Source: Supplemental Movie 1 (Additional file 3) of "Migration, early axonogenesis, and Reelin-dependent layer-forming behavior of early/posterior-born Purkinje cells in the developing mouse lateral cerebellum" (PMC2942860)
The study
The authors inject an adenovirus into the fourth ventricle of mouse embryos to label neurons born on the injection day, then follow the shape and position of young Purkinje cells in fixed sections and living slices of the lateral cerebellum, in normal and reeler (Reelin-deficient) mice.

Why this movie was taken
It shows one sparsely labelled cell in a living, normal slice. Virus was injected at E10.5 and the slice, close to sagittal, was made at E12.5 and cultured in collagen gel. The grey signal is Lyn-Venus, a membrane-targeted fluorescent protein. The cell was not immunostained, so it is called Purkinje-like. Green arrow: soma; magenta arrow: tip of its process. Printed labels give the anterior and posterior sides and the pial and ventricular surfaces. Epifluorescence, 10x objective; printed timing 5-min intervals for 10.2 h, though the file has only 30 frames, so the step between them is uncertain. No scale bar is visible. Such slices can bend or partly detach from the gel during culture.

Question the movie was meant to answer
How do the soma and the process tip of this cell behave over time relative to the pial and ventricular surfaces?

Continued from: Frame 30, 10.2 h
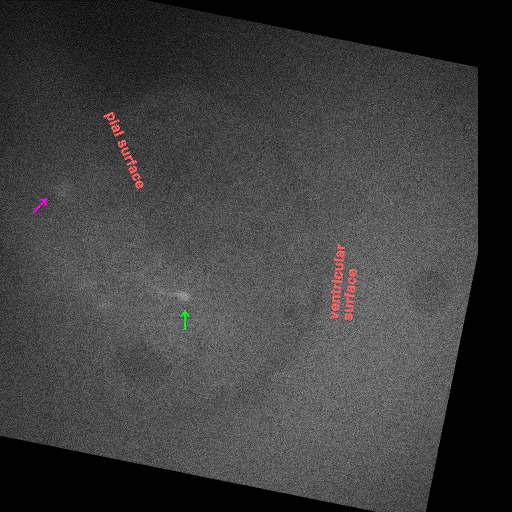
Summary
Newborn Purkinje cells leave the ventricular zone; migrating neurons in general extend a leading process, then draw the nucleus and soma along it (PMC7490296). This Purkinje-like cell begins near the posterior ventricular surface with a long, bent process, faintly traceable from the first frame and ending just deep to the pial cleft. Until about 3.9 h the soma moves largely with the tissue, while the tip gains about one soma length (0–2.5 h). From about 3.9 h the soma advances anteriorly past tissue landmarks on both sides of it. It thins by 4.9 h, splits into two swellings by 5.3 h, stretches until 6.0 h, and gathers its rear into one compact body by 7.4–7.7 h. Microtubule pulling and rear actomyosin contraction probably drive this, though neither is labelled. From about 8.1 h the soma nearly pauses, tapering again by 10.2 h.

About a third of the soma's total movement exceeds that of the tissue; the rest is slice drift and bending. The tip advances too, so the cell stays long.

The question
Partly. The soma clearly moves away from the posterior ventricular surface, mostly between 3.9 and 7.7 h; its distance from the authors' label there nearly doubles. Its path is anterior, along its process, with no clear gain toward the pia: it stays about as far from the lower ventricular surface as it began. The tip also advances, anteriorly and toward the pial side, gaining on landmarks near the soma, on the posterior lobe's pial crest and on other faint spots beside it. It passes anterior of the cleft, so its final distance from the nearest pia is unclear. Tip-to-soma distance rises by roughly a tenth to a sixth. The soma therefore follows without catching its tip. Slice bending, a faint shaft (its far part is lost late on), hand-placed labels, no scale bar, uncertain frame timing and a single unstained cell limit this.

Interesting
1. The soma splits into two swellings, its front advances first, and its rear then catches up (5.3–7.7 h). This resembles saltatory movement in which a swelling forms ahead of the soma. High confidence in the sequence, low in the mechanism and in where the nucleus sits. Test: label nucleus and centrosome, image confocally, and inhibit myosin II acutely.

2. The soma closes on the bend in its process: the straight base shrinks by about two-thirds between 3.5 and 9.5 h, while the bend keeps its place in the tissue. The process may act as a preset track, making this migration largely tangential. Moderate confidence, since the shaft is faint. Test: trace it in three dimensions with fiducial beads, stain for radial fibres and axons, and watch whether the soma turns at the bend.

3. The tip advances by about as much as the soma does, so the process is remade at its far end as it is used up at its base. It could be a growing leading process or an early axon. In the authors' E13.5 movie of a similar cell, the tip moves anteriorly while the soma stays still, so tip advance need not depend on somal movement. Moderate confidence in the advance, low in the identity. Test: image growth cone actin and microtubule polarity, stain afterwards for Purkinje and axonal markers, and compare reeler slices.

